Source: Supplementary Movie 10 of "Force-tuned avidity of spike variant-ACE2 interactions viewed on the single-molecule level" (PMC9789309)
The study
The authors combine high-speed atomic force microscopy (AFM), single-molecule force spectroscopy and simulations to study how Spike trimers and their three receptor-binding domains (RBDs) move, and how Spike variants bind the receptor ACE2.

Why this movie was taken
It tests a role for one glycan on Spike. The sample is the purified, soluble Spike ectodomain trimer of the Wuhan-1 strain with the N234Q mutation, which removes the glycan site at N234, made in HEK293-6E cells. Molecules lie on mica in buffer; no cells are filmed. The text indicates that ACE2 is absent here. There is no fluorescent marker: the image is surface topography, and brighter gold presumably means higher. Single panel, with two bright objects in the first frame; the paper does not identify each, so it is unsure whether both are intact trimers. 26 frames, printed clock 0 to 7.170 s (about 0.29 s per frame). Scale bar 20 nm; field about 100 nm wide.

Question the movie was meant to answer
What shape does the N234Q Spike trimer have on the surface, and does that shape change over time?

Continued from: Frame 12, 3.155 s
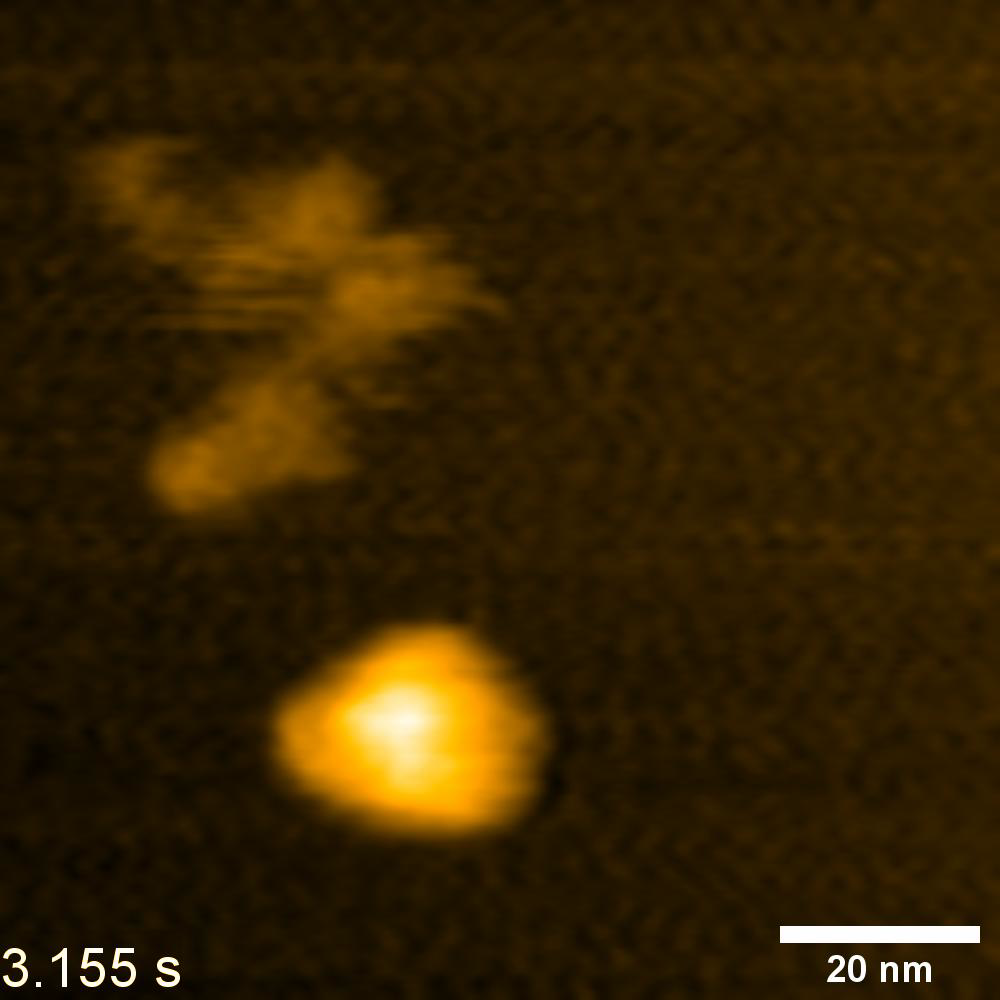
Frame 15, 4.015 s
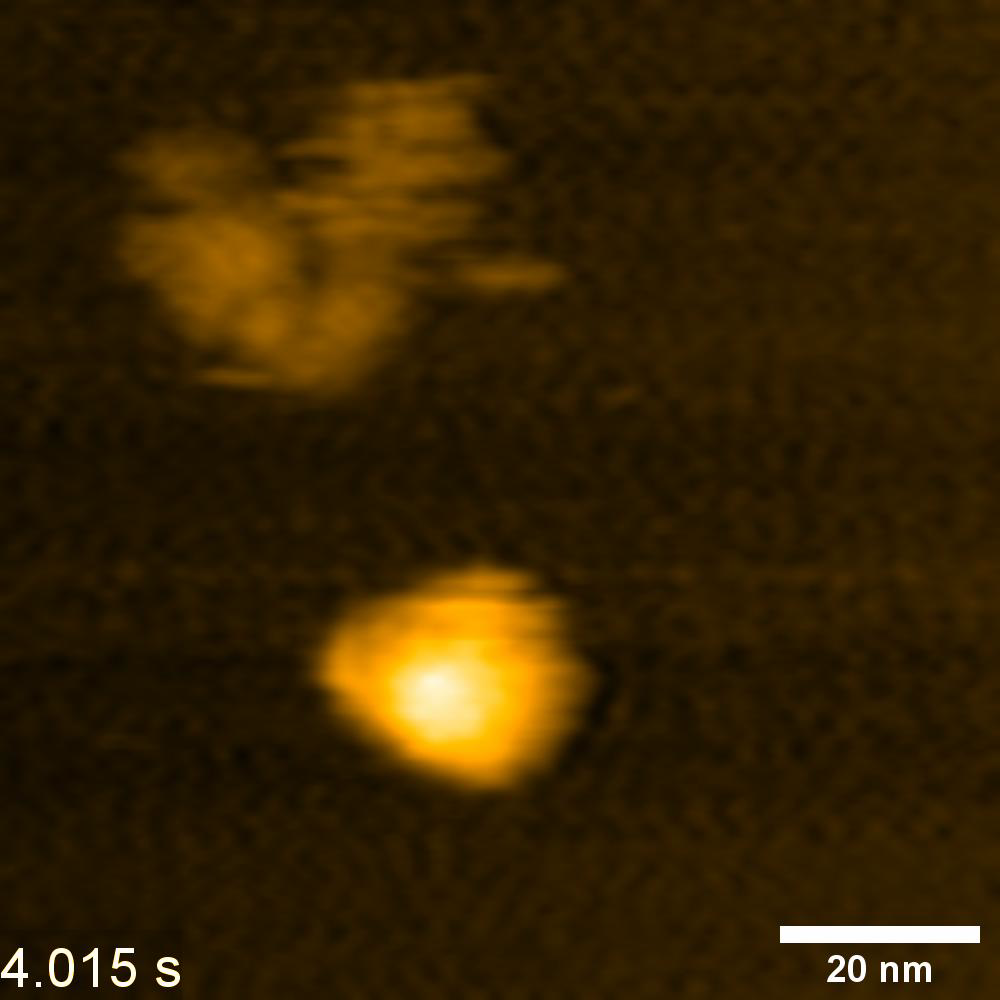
The trimer keeps its compact, three-cornered body, about 27 by 22 nm, while its side facing the neighbour becomes mobile. That side breaks into a band, then a brief point, then a low streaked ledge over three successive scans, and the summit ends about 2 nm farther from it. A flexible RBD or N-terminal domain could do this, as could a slight tilt or the tip nudging that edge. No separate raised domain appears, so RBD-up is still not shown. The trimer's final jump of about 6 nm is probably image drift, because the irregular particle shifts the same general way in the same scan.

The irregular particle lets go at its lobe nearest the trimer between 3.442 and 3.728 s, so the second anchor I proposed was only temporary. Its material folds back into a loop around a small hollow, then a V with one streaking, mobile arm. The small patch separates, then rejoins, again suggesting a tether. Loosely linked domains or pieces would rearrange this way, unlike the trimer.

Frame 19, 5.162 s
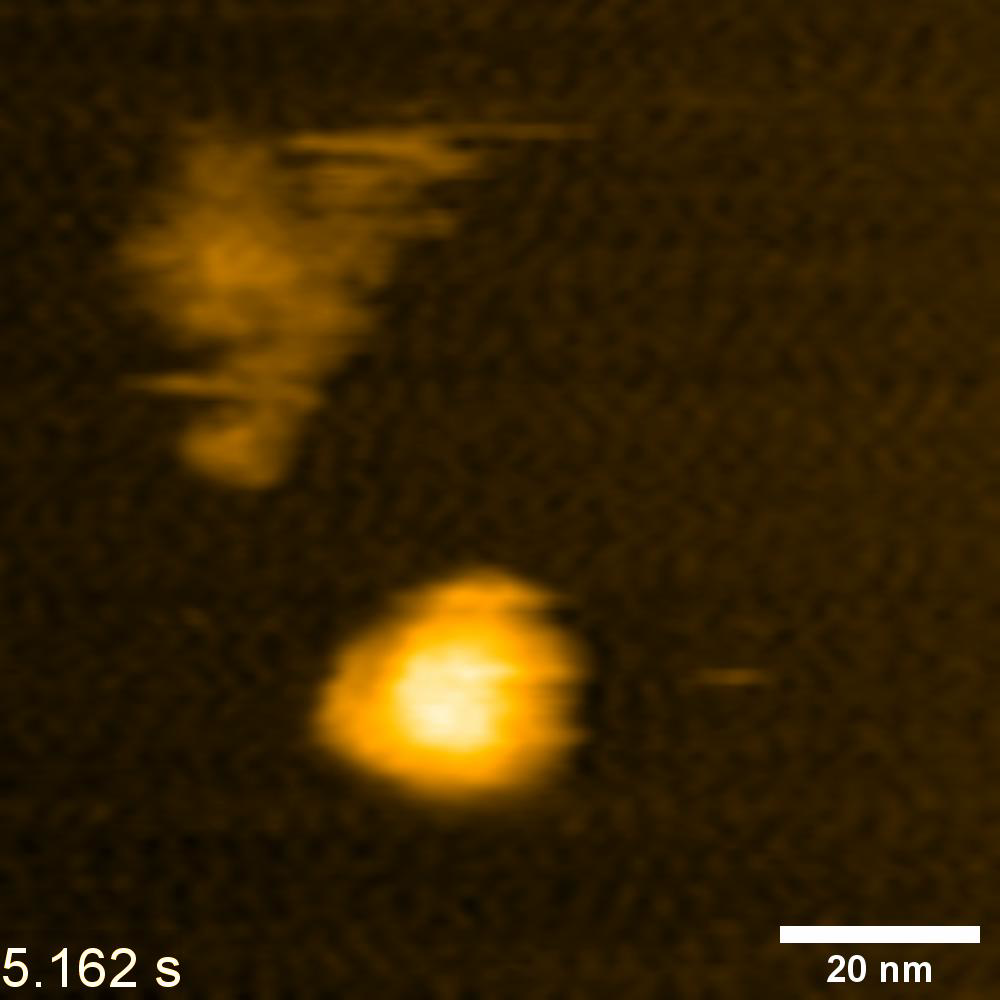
The trimer holds its place and rounded-triangular shape for more than a second, about 27 by 23 nm, so it seems firmly settled without opening. Its corners fluctuate: the one on its outer flank is drawn out into a low lobe at 4.876 s, then blends back into the body. A flexible RBD or N-terminal domain could do this, as could a small tilt. The summit looks broader at 5.162 s, but it contains a scan-line step, and a brief streak lies beyond the body at nearly the same level, so tip contact or motion during the scan is likelier than a rising RBD.

The irregular particle keeps rearranging around one lobe that stays within a few nanometres, probably its present anchor. At 4.589 s it resolves into several lobes joined by low bridges, one pointing toward the trimer; by 4.876 s it is a V again, and finally its mobile arm shortens and the material tapers toward the trimer without visibly touching it. These repeated returns favour linked, loosely adsorbed domains over independent fragments.

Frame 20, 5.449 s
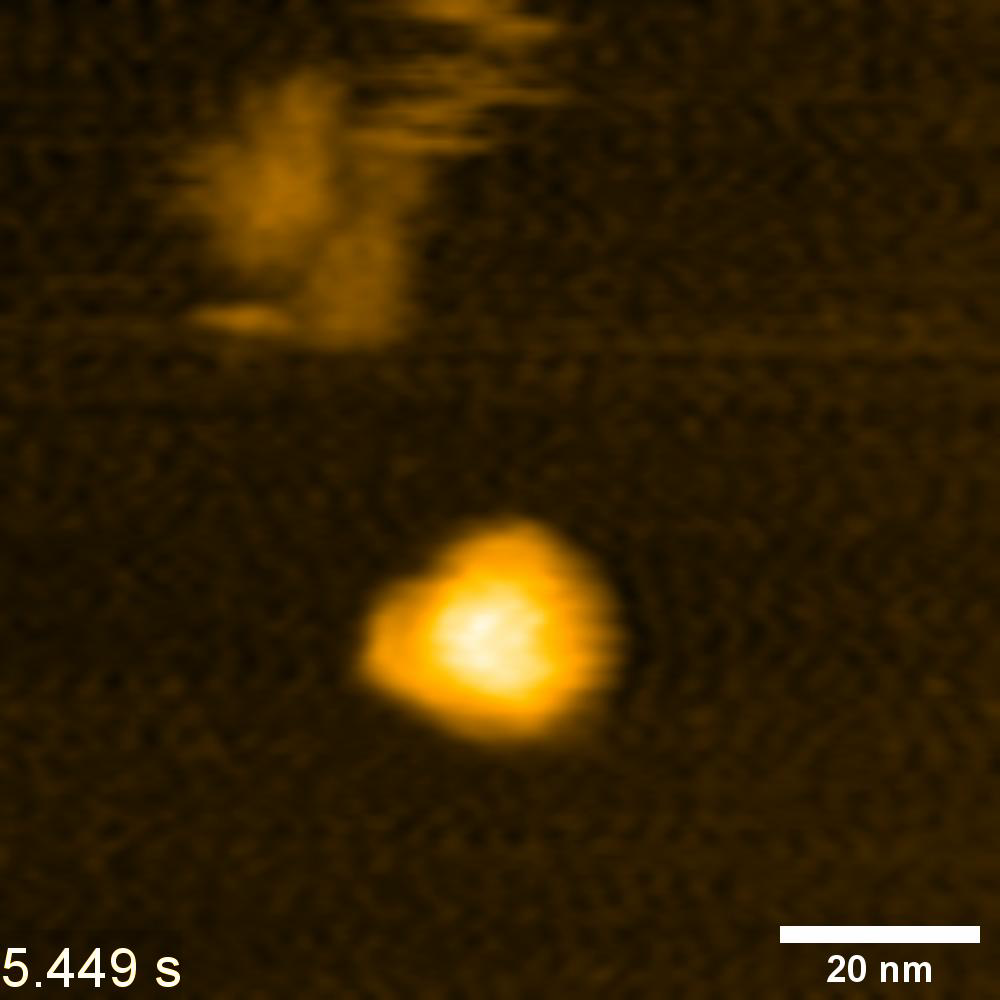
The trimer keeps its closed, three-cornered body while the irregular particle changes shape again. Both particles shift about 7-8 nm in the same direction, so this is most likely drift of the scanned area, not Spike moving across the mica. Relative to that shift, the trimer stays put at about 26 by 23 nm. A shallow notch sets its outer-flank corner off from the corner facing the neighbour, which would suit slight movement of a peripheral S1 domain or a small tilt. The broad summit persists without the earlier step and streak, which weakens my tip-contact explanation. A real tilt, or domains at similar heights, now seems more plausible, but no separate RBD rises from it.

The irregular particle loses its tapered end toward the trimer, which now stops abruptly between scan lines beside a brief isolated band, so that part probably swung away during the scan. Its opposite arm reaches farther out as broken streaks, meeting the field edge. The main lobe persists, supporting it as the anchor.

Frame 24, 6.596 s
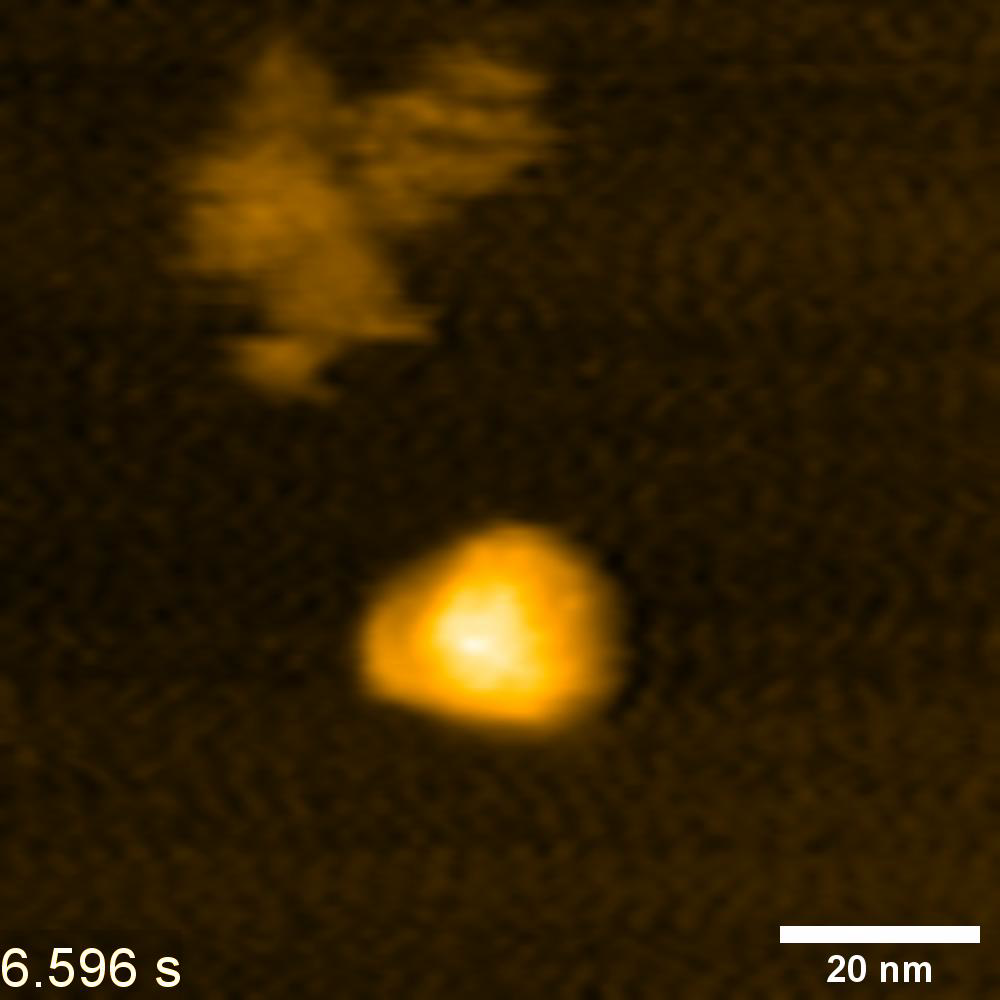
The trimer stays locked in its closed, three-cornered shape for another second or so, with only small readjustments at the top. It holds its place at about 26 by 22 nm, and the notch beside its outer-flank corner fills in by 5.736 s, so that change was brief. The broad summit, roughly three-sided at first, narrows to one smaller high area by 6.310-6.596 s. Slight tilting or small shifts among S1 domains could do this, and changing tip contact remains possible. No domain rises separately, which is compatible with RBD-down without the N234 glycan but does not establish it.

The irregular particle keeps its main lobe in place while its other parts swing. Its side arm draws in by 6.023 s, then reaches out again, and brief sideways streaks probably catch faster excursions. The end toward the trimer repeatedly reappears as streaks or a small lobe, supporting a tether. Spread over about 35 nm but much lower than the trimer, it more likely represents an opened or damaged Spike, or linked pieces, than an intact upright trimer.

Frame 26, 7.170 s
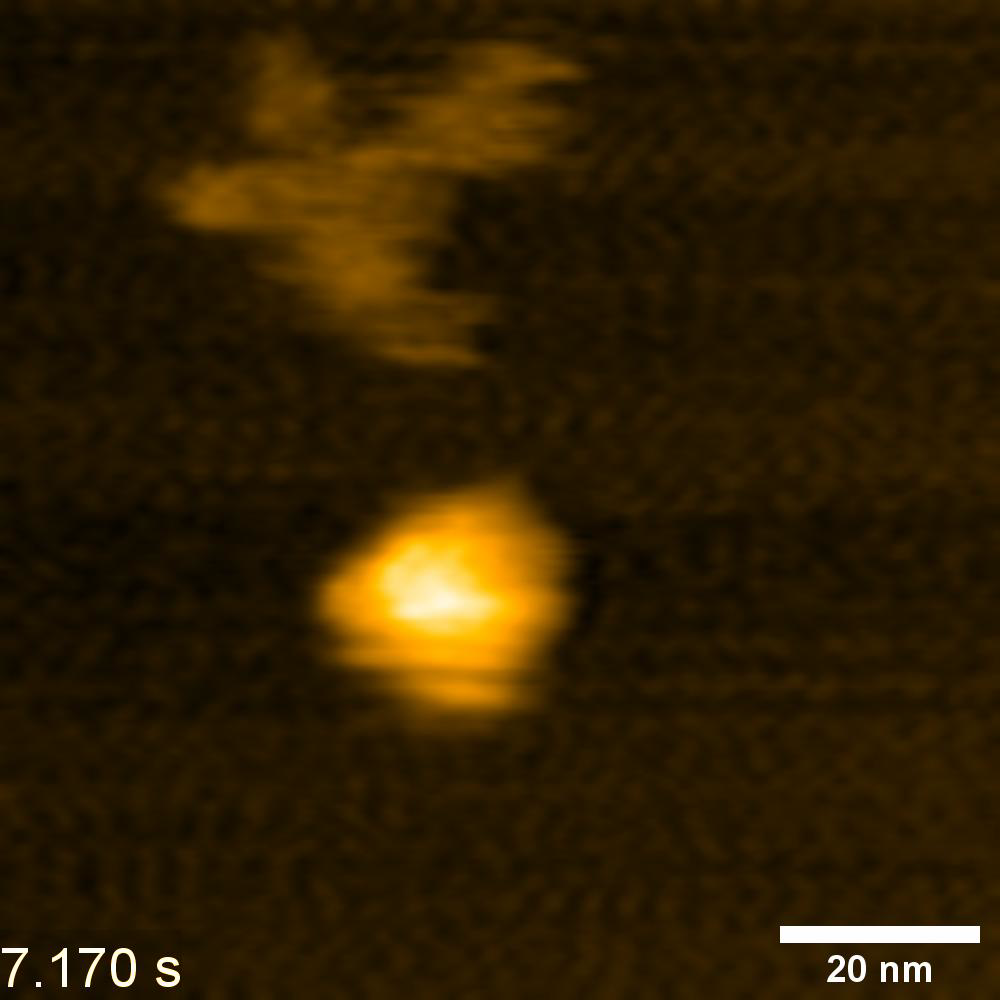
The trimer breaks its firm hold on the mica and moves as a whole body, so "locked" in my last note was too strong. At 6.883 s it starts abruptly at nearly full width, slides sideways, then jumps back about 8 nm within a few scan lines, with a brief streak beyond it. By 7.170 s it is whole and roughly three-cornered, about 25 by 25 nm. It lies some 5 nm from its old place while the irregular particle shows no matching shift, so this is probably real movement rather than drift. Weak adsorption and tip pushing fit best. Its ragged far edge ends in a separate band, suggesting continued wobble. The summit rearranges, but no raised RBD is resolved; the persistent compact body remains compatible with RBD-down.

The irregular particle's main lobe thins into several arms joined near the middle, weakening my idea that this lobe is the single anchor. The patch at its far end stays in place, and the end toward the trimer swings sideways, again favouring loosely linked pieces held at several weak contacts.

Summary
Spike is a trimer whose S1 subunits, each carrying an N-terminal domain and a hinged RBD, cap the S2 stalk. In other work, the N234 glycan props up raised RBDs (PMC10880061), and losing it favours RBD-down and weakens ACE2 binding.

Here the compact particle, probably an intact N234Q trimer, appeared as a closed body with one main high area. It was rounded and about 20 nm across at 0 s, showed a brief side lobe at 1.434 s, and vanished except for streaks at 1.721 s. A compact particle was present again at 2.008 s, centred about 14-17 nm from the old site, while the neighbour showed no matching shift. Most likely the same weakly held trimer came loose and readsorbed, but it was not followed through the gap and could have been replaced. It lengthened at 2.581 s, then held a rounded triangle from about 3.155 to 6.596 s, until it slid and shifted at 6.883-7.170 s.

Its neighbour began lower and irregular, lost more height by 1.434 s, and spread into lobes and arms more than 30 nm long, apparently linked. It is probably an opened or damaged Spike, or linked pieces. Thermal motion and tip pushing could drive both behaviours.

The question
The movie answers this partly. The probable N234Q trimer is compact, rounded to three-cornered and about 20-28 nm across (0, 2.581, 5.162 and 7.170 s). Its outline does change, but modestly: a lobe appears and goes (1.434 s), one axis lengthens (2.581 s) and its corners and summit fluctuate. The lasting change, from rounded to three-cornered, comes after the body has moved to a new site, so it may reflect a new orientation, or another molecule, more than a conformational change. Whole-body rolling or tilting, small domain shifts and tip contact could each cause the smaller changes. No separate RBD rises, which is compatible with RBD-down but does not prove it, because individual RBDs are unresolved and the trimer's orientation is unknown. The second particle changes shape greatly, but its identity is uncertain. Without wild-type Spike here, no effect can be assigned to the missing glycan.

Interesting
1. The neighbour flattens and spreads but its parts mostly stay together (0, 1.434 and 7.170 s). This could be a trimer coming apart on mica through loosened S1 or separating protomers. The spreading is clear; the cause is a guess. Crosslinked or proline-stabilised N234Q Spike, imaged at several tip forces, would test it.

2. The compact trimer is broader and three-cornered after its brief absence and change of site (0 versus 5.162 s). It may have readsorbed nearer its threefold axis, its S1 domains may have spread slightly, or a second Spike may have landed. I am confident of the move and moderately confident of the shape change, but not of its cause. Faster scans through such jumps, height measurements, and simulated AFM images of RBD-up and RBD-down models in different orientations could separate these.

3. Low lobes come and go at the trimer's edge (1.434 s; also 4.876 s) while the body persists. They could be flexible RBDs or N-terminal domains; confidence is low, because tilt or tip pushing would look similar. Domain-specific Fab labels, RBDs locked down by disulfides, and matched wild-type movies would test this.

